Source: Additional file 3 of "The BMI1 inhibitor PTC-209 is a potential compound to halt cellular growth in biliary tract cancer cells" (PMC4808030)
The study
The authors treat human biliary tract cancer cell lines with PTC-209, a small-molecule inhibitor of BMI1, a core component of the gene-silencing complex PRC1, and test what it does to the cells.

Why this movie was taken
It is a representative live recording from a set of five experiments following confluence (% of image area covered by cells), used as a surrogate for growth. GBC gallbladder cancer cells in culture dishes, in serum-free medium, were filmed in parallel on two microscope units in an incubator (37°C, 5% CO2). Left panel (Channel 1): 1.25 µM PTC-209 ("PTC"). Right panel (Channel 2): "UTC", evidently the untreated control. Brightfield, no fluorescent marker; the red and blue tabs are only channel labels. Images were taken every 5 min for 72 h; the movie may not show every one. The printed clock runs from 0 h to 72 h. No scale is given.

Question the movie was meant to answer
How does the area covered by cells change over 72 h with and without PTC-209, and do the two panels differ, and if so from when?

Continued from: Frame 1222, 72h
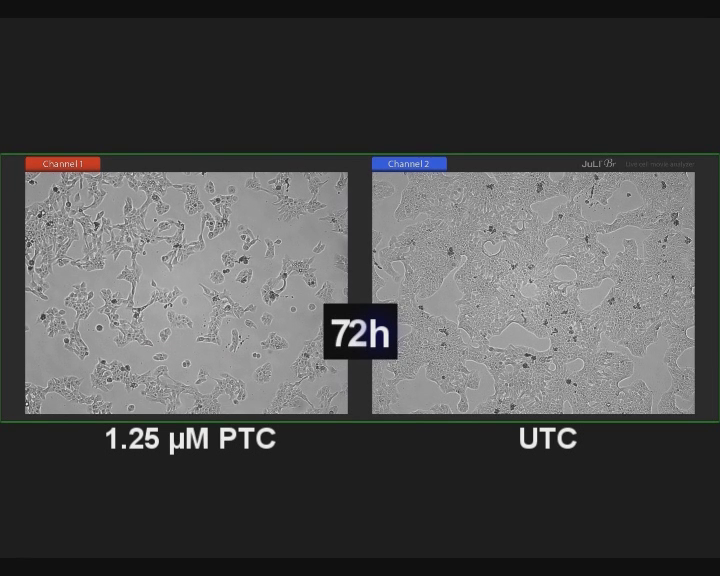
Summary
Gallbladder cancer cells grow as cohesive epithelial islands, so the area they cover depends on cell number, spreading, migration and loss. At 0 h both dishes hold similar subconfluent islands, and cells in both flatten and gain a little ground through about 3-5 h. Treated cells start to slow between 1 and 2 h and by 4-5 h move about half as far as untreated cells. By 11 h untreated islands form a shifting network, and by 27 h packed, smooth-edged sheets of smaller cells, which then slow and close gaps, probably by crawling and border actomyosin tension. Division is visible in both dishes. Rounded cells are most numerous near 8 h without the drug, but at about 17-19 h with it, when some divide and others stay round for hours. Treated groups then re-spread or cluster without gaining ground. In myeloma cells PTC-209 lowers BMI1, raises CDKN1A within 5 h and causes G1 accumulation by 24 h (PMC4776359). The delayed divergence in cover fits that mechanism, but BMI1 and target genes were not observed here.

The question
Untreated cover rises from roughly half of the field at 0 h to about three-quarters by 27 h and 85% at 72 h, without reaching full confluence. Treated cover rises with it to about 5 h, then stalls, and slips by 7-10% of its value between 30 and 72 h, ending near its start. The panels match to about 7 h, part from about 9 h, and differ clearly by 13-15 h and strongly by 72 h. Absolute values depend on how cell edges are drawn, and there is one field per dish, but the order and timing do not depend on the threshold. The movie does not show how much of the gap comes from slower division, death or weaker spreading, or whether the effect requires BMI1.

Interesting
1. Movement differs hours before cover. From equal starting rates, treated cells slow within 1-4 h, while untreated cells keep their pace until they pack and reach a similar low rate by 45-50 h. The drug may act on motility early, perhaps independently of BMI1 loss. Confidence is high for this field, low for cause. Track nuclei in replicate fields with vehicle, time BMI1 loss, and compare with BMI1 knockdown.

2. Treated cells still divide, but some stay round for 5 h or more and some daughters never spread. This could be prolonged mitosis or unstable adhesion. A related BMI1 inhibitor, PTC-318, lengthened mitosis in HAP1 cells from 31 to 131 min (PMC7188281), and PTC596 inhibits microtubule polymerization (PMC7822878). Confidence is moderate for delayed rounding, low for cause. Image H2B, tubulin and paxillin with a caspase reporter, then wash out the drug.

3. Dark clumps collect on untreated sheets from about 30 h, mostly after dense packing. Crowded cells may be extruded, as in other epithelia (PMC12571905), or serum-free conditions may kill some; confidence is low because drifting debris is possible. Follow nuclear and caspase reporters at higher magnification, varying density and serum, and test whether extrusion needs ROCK.

